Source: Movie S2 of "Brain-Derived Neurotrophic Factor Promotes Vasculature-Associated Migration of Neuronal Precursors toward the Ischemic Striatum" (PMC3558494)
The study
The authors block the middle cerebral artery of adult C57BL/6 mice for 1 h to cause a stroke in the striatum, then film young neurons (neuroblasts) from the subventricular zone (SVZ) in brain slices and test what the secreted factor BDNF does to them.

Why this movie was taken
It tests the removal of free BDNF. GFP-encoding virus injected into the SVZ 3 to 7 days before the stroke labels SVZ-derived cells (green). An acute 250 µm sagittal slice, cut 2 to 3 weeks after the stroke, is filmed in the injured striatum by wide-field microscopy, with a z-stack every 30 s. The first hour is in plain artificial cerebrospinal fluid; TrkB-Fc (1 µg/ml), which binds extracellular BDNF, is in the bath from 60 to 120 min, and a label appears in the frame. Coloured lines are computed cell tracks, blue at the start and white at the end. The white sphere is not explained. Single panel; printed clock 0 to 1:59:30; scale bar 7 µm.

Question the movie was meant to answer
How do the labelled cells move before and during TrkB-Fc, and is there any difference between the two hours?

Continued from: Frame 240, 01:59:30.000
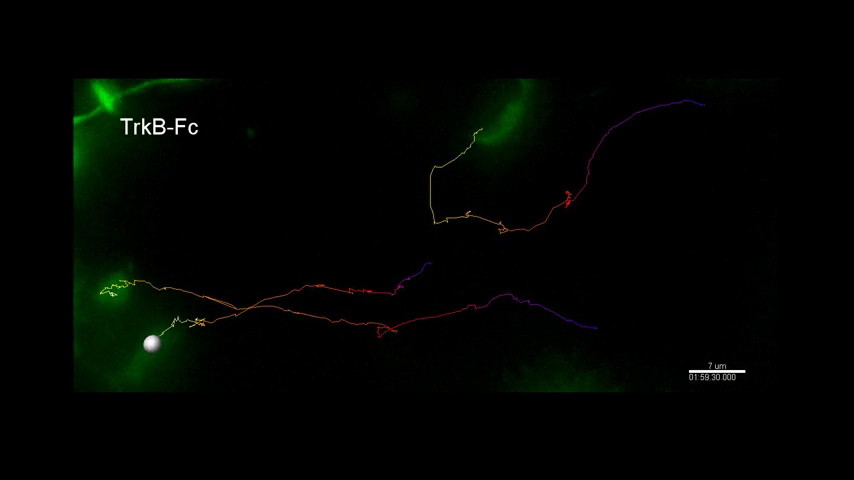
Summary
Labelled SVZ-derived cells, most likely neuroblasts, migrate through the stroke-injured striatum in saltatory cycles. A leading process reaches ahead, GFP-filled cytoplasm gathers in it, and the soma then follows, probably pulled by actomyosin (not labelled).

In plain fluid (0–60 min), the upper cell rounds a bend by 17 min, waits from about 29 to 45 min, then steps. The third cell runs about 11 µm from 27 to 32.5 min, peaking near 3 µm/min, and the central cell advances in shorter steps. By track, sampled every 5 min, upper, third and central cells cover roughly 35, 45 and 22 µm.

In TrkB-Fc, the lower two cells run on together, cross and separate by 77 min. One then creeps to a near-halt. The other rocks in place for about 33 min from 68 min, sliding back about 2.5 µm at 85–88 min, while a thin process extends in a new direction; it restarts around 102–104 min and follows that process. The upper cell steps at 72–74 min, turns sharply at 79–89 min, and finally heads partly back, covering about 30 µm including its untracked end.

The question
The movie answers this partly. Cells step, pause and steer in both hours, so removing free BDNF does not abolish migration. The 29:00 and 53:30 frames show baseline travel; those at 1:29:00 and 1:59:30 show the upper cell turning and advancing in TrkB-Fc.

The upper cell covers similar ground in both hours. The lower pair falls from about 67 µm combined to about 45 µm, mostly because the third cell slows; the central cell's travel changes little, whichever identity it has after the crossing. The pair covers about 25 µm in the first 15 min of TrkB-Fc, as fast as at any time in the baseline, then only about 7 µm per 15 min, against 10–25 µm before. What fails in the stalled cell is soma advance rather than protrusion.

Slow TrkB-Fc penetration would fit this delay, and in rostral migratory stream slices TrkB-Fc likewise left neuroblasts moving but immobile for longer (PMC4324876). In the study's companion movie with BDNF added, a cell that gained about 2 µm in the first hour advanced about 13 µm after roughly 77 min, the opposite change. But slice decline or obstacles could also slow the lower pair. Three cells without an untreated second hour cannot decide.

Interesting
1. The upper neuroblast turns twice (about 12 and 80 min) by losing one branch while GFP fills another, before its soma follows. At the second turn both branches coexist for about 10 min. Branch selection may set direction, even with free BDNF depleted. I am fairly sure of the order, less sure of retraction versus focus loss. Test: image centrosome and nucleus at high resolution and ablate one branch.

2. The lower neuroblasts converge, share a route around 60–66 min, then part. Two diverging processes reach ahead before the bodies separate, so their routes were probably chosen first by the processes. They may use a common vessel or astrocyte process, or touch each other. Confidence is low, because blur hides depth and contact. Test: label vessels and astrocytes, give the cells different colours, and image confocally.

3. A GFP-bearing cell at the field's corner, about 24 µm from where the leading lower cell stops, shows long, thin processes by 1:59:30 while staying nearly in place. It could be a settled cell growing processes, or a non-neuroblast. Confidence is low: the field's edge cuts it off at first, and a slow tissue shift of 2–4 µm brings more of it into view. Test: follow it in full z-stacks with a wider field, then stain for doublecortin and GFAP.

